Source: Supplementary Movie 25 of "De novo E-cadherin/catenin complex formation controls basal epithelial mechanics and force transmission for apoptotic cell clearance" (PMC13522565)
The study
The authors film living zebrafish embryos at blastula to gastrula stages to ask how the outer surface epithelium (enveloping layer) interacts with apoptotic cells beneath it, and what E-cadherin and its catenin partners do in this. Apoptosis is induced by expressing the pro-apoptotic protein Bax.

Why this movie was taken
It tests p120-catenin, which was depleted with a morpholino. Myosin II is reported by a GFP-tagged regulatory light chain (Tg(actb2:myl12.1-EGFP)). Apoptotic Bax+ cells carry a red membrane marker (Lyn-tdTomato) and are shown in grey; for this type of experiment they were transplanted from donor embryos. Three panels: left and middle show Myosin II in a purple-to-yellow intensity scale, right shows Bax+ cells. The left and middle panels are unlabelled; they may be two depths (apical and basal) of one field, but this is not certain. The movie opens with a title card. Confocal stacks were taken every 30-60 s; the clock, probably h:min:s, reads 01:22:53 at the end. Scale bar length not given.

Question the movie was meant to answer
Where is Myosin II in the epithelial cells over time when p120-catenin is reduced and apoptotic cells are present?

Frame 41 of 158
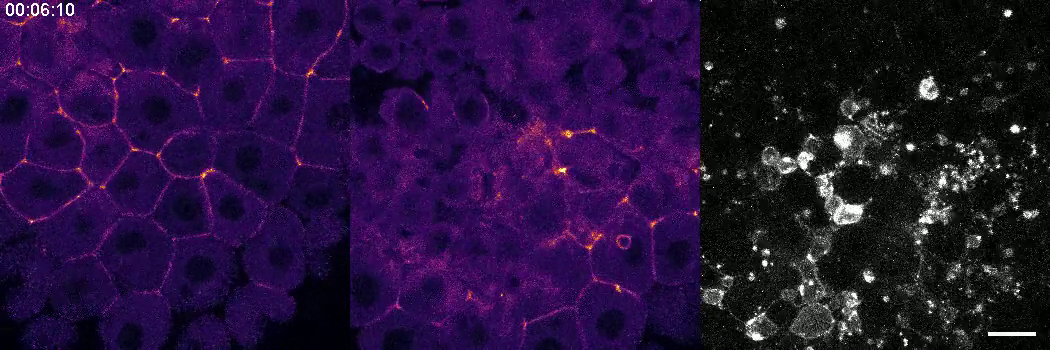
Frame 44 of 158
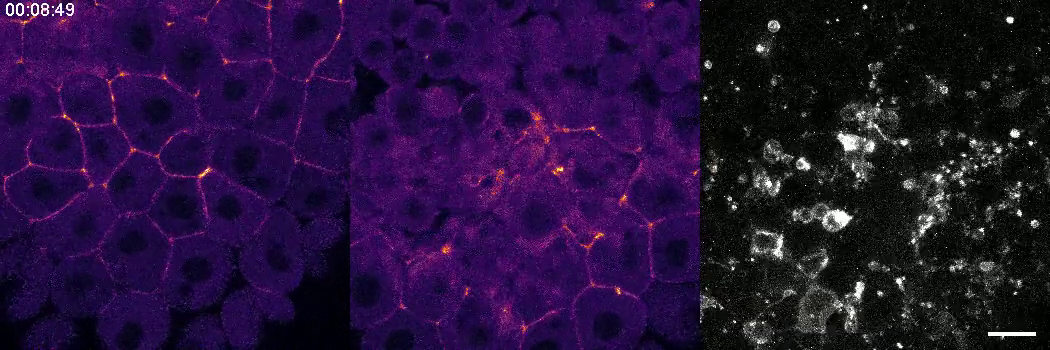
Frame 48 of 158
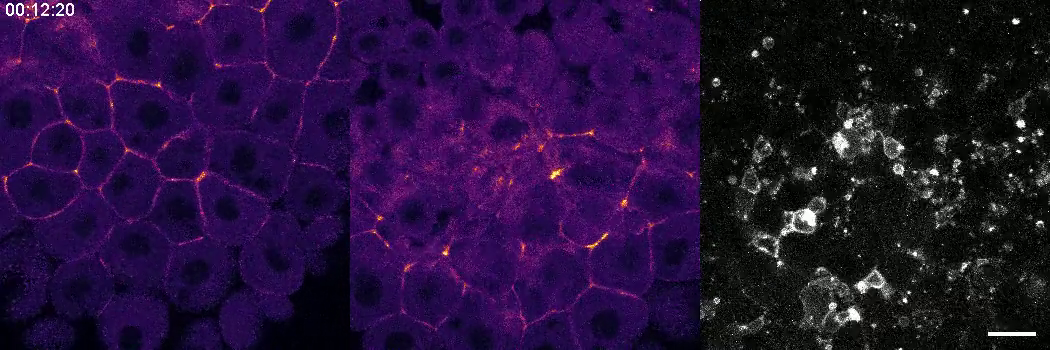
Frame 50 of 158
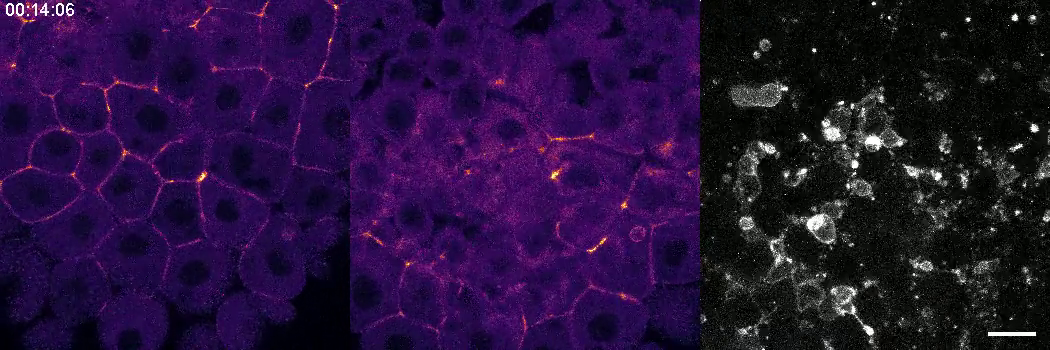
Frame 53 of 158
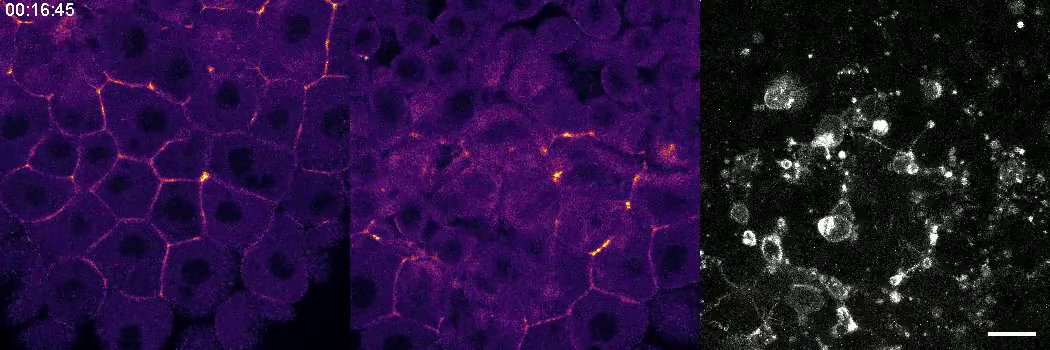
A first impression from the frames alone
Small Myosin II rings recur in one neighbourhood at roughly ten-minute intervals. Seen: closed rings appear at about 00:05, 00:14, 00:24 and 00:36, each lasting from one to a few time points, in nearly the same part of the sheet. The first is basal, the second is in both planes, and the third is clear within a superficial cell profile. Only the first clearly holds Bax+ signal. Inference: one cell may repeatedly make actomyosin-coated compartments (cups, macropinosomes) or contractile blebs; actomyosin is known to surround retracting blebs and closing cups. Recurrence in one place suggests a locally primed cell rather than random events. Four events are too few to prove a period.

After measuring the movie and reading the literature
Repeated Myosin rings are probably cell-eating events
In one small area of a zebrafish embryo's surface layer, rings of the motor protein Myosin II appear four times in 40 minutes; one clearly surrounds a piece of dying cell, and the other three probably are the same brief coat, which the source paper already describes, although dying-cell signal is only moderate or weak for them.

Tests that came out against or could not be run come first. Bax+ cargo is clear in 1 of 4 rings, moderate in 1 and not shown in 2; the pooled test reaches only the 90th percentile. I could follow no phagosome after any of the four, and the lumen is not darker than cytoplasm in the second to fourth rings. Full stacks and a fluid marker are not available, so closure, depth and empty compartments are untested.

The rings themselves are real: 4 of 4 listed events, in one embryo, about 4-5.5 um across, at 05:17-06:10, 14:06, 23:48-25:34 and 36:09-39:40. The single-frame ring at 14:06 is weakest. No clean ring was found among 12 other detector patches displayed, though lower hits were not all viewed. Junction outlines suggest one host cell, by eye in single planes.

The first ring closes around a Bax+ ring of the same size that was already there, and Myosin II falls to background one frame later. This one is very probably an uptake. The fourth lies over Bax+ dots.

The controls supply the nearest match. In Movie 20 Myosin II gathers on a Bax+ target, forms a ring at 02:24 and is largely gone from the top view at 03:12, with a trace left in the reslice. Movie 21 shows at least six rings by eye, three at one site around 01:00:56, 01:06:33 and 01:12:09. So in these movies neither the ring nor its return to one site is confined to p120 loss. I saw no clean ring in the E-cadherin morphant or the alpha-catenin morphant, but detector threshold and display limit both negatives.

The paper states that Myosin II rises at the cup until closure and falls on internalisation; its control figure contains such a ring and it plots residual phagosomes of this size in p120 morphants. The passages read do not mention these four rings or repetition in one cell. Myosin-II rings in closing cups are known in macrophages.

I read the first ring as uptake (about 90%) and all four as uptakes with about 65% confidence. Macropinosomes, blebs and recoating of one phagosome are not excluded. What is seen is recurrence in one neighbourhood; its cause is untested. A primed cell or a true period is not supported by four events and three unequal intervals.

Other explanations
1) Macropinosomes or empty cups (about 12%, mainly R2 and R3). For: red signal not shown in these two. Against: size and lifetime like R1 and control rings; a fluid-filled lumen should look dark and does not.
2) Contractile blebs or folds of the host or a deep cell (about 10%). For: lumen as bright as cytoplasm in R2-R4; Myosin II coats retracting blebs (established knowledge). Against: R1 coincides with Bax+ membrane; no bleb neck seen, though single planes cannot exclude it.
3) Recoating of one persisting phagosome (about 8%). For: same neighbourhood; at the control site three rings with onset about 5.6 min apart (2 intervals) and dark bodies in some frames between. Against: in the main movie positions differ by up to about 22 px, planes differ, and no phagosome was followed between rings (0 of 3 intervals).
4) Sections through apical domes or vertices (about 4%, mainly R2, which lies by a vertex). Against: thin closed circles absent in adjacent frames.
5) Display or compression artefact (under 1%): 3 of 4 rings span more than one time point, and R2 appears in both planes.

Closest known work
PMC13522565 (opened; the source) is nearest: same reporter and tissue, transient Myosin II on the closing cup in controls. Left as new: only that complete transient rings also occur in one p120-morphant embryo and recur in one neighbourhood, which is not explained.
PMC8585483 (opened, passages): myosin-II forms contractile rings in the phagocytic cup of macrophages and aids closure; different cell and target.
PMC9485704 (opened, passages): MRCKbeta/myosin-II drives cup closure in retinal pigment epithelium; repeated rings not seen in the passages.
PMC4359923 (abstract only): actomyosin coats on fused secretory vesicles; different process.
Phagosome "actin flashing" is recalled; two searches did not clearly return it, so it is a lead only. PMC2920849 (abstract only): actin around a fungal phagosome.

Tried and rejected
Against the uptake reading, all kept in the report: Bax+ signal not shown in 2 of 4 rings; pooled Bax test only 90th percentile; lumen not dark in R2-R4; no persisting phagosome followed in 4 of 4 events.
Detector limits: thresholds of 10-12 in the other movies are close to the score of R2 (12.4), so faint rings could be missed; not all hits were displayed. Top E-cadherin-morphant hits were junction gaps and bright irregular filaments. Movie 27 has different display scaling, so it is not a clean negative.
Dropped: that rings last longer in the morphant (R4 lasts 5 frames, R1-R3 1-3, one embryo each); a fixed period (3 unequal intervals); that absence of rings in E-cadherin morphants shows failed uptake (one movie).
Corrected from my first version: that Myosin II is gone by 03:12 in Movie 20. A trace stays arrowed in the reslice at 03:12-04:00.

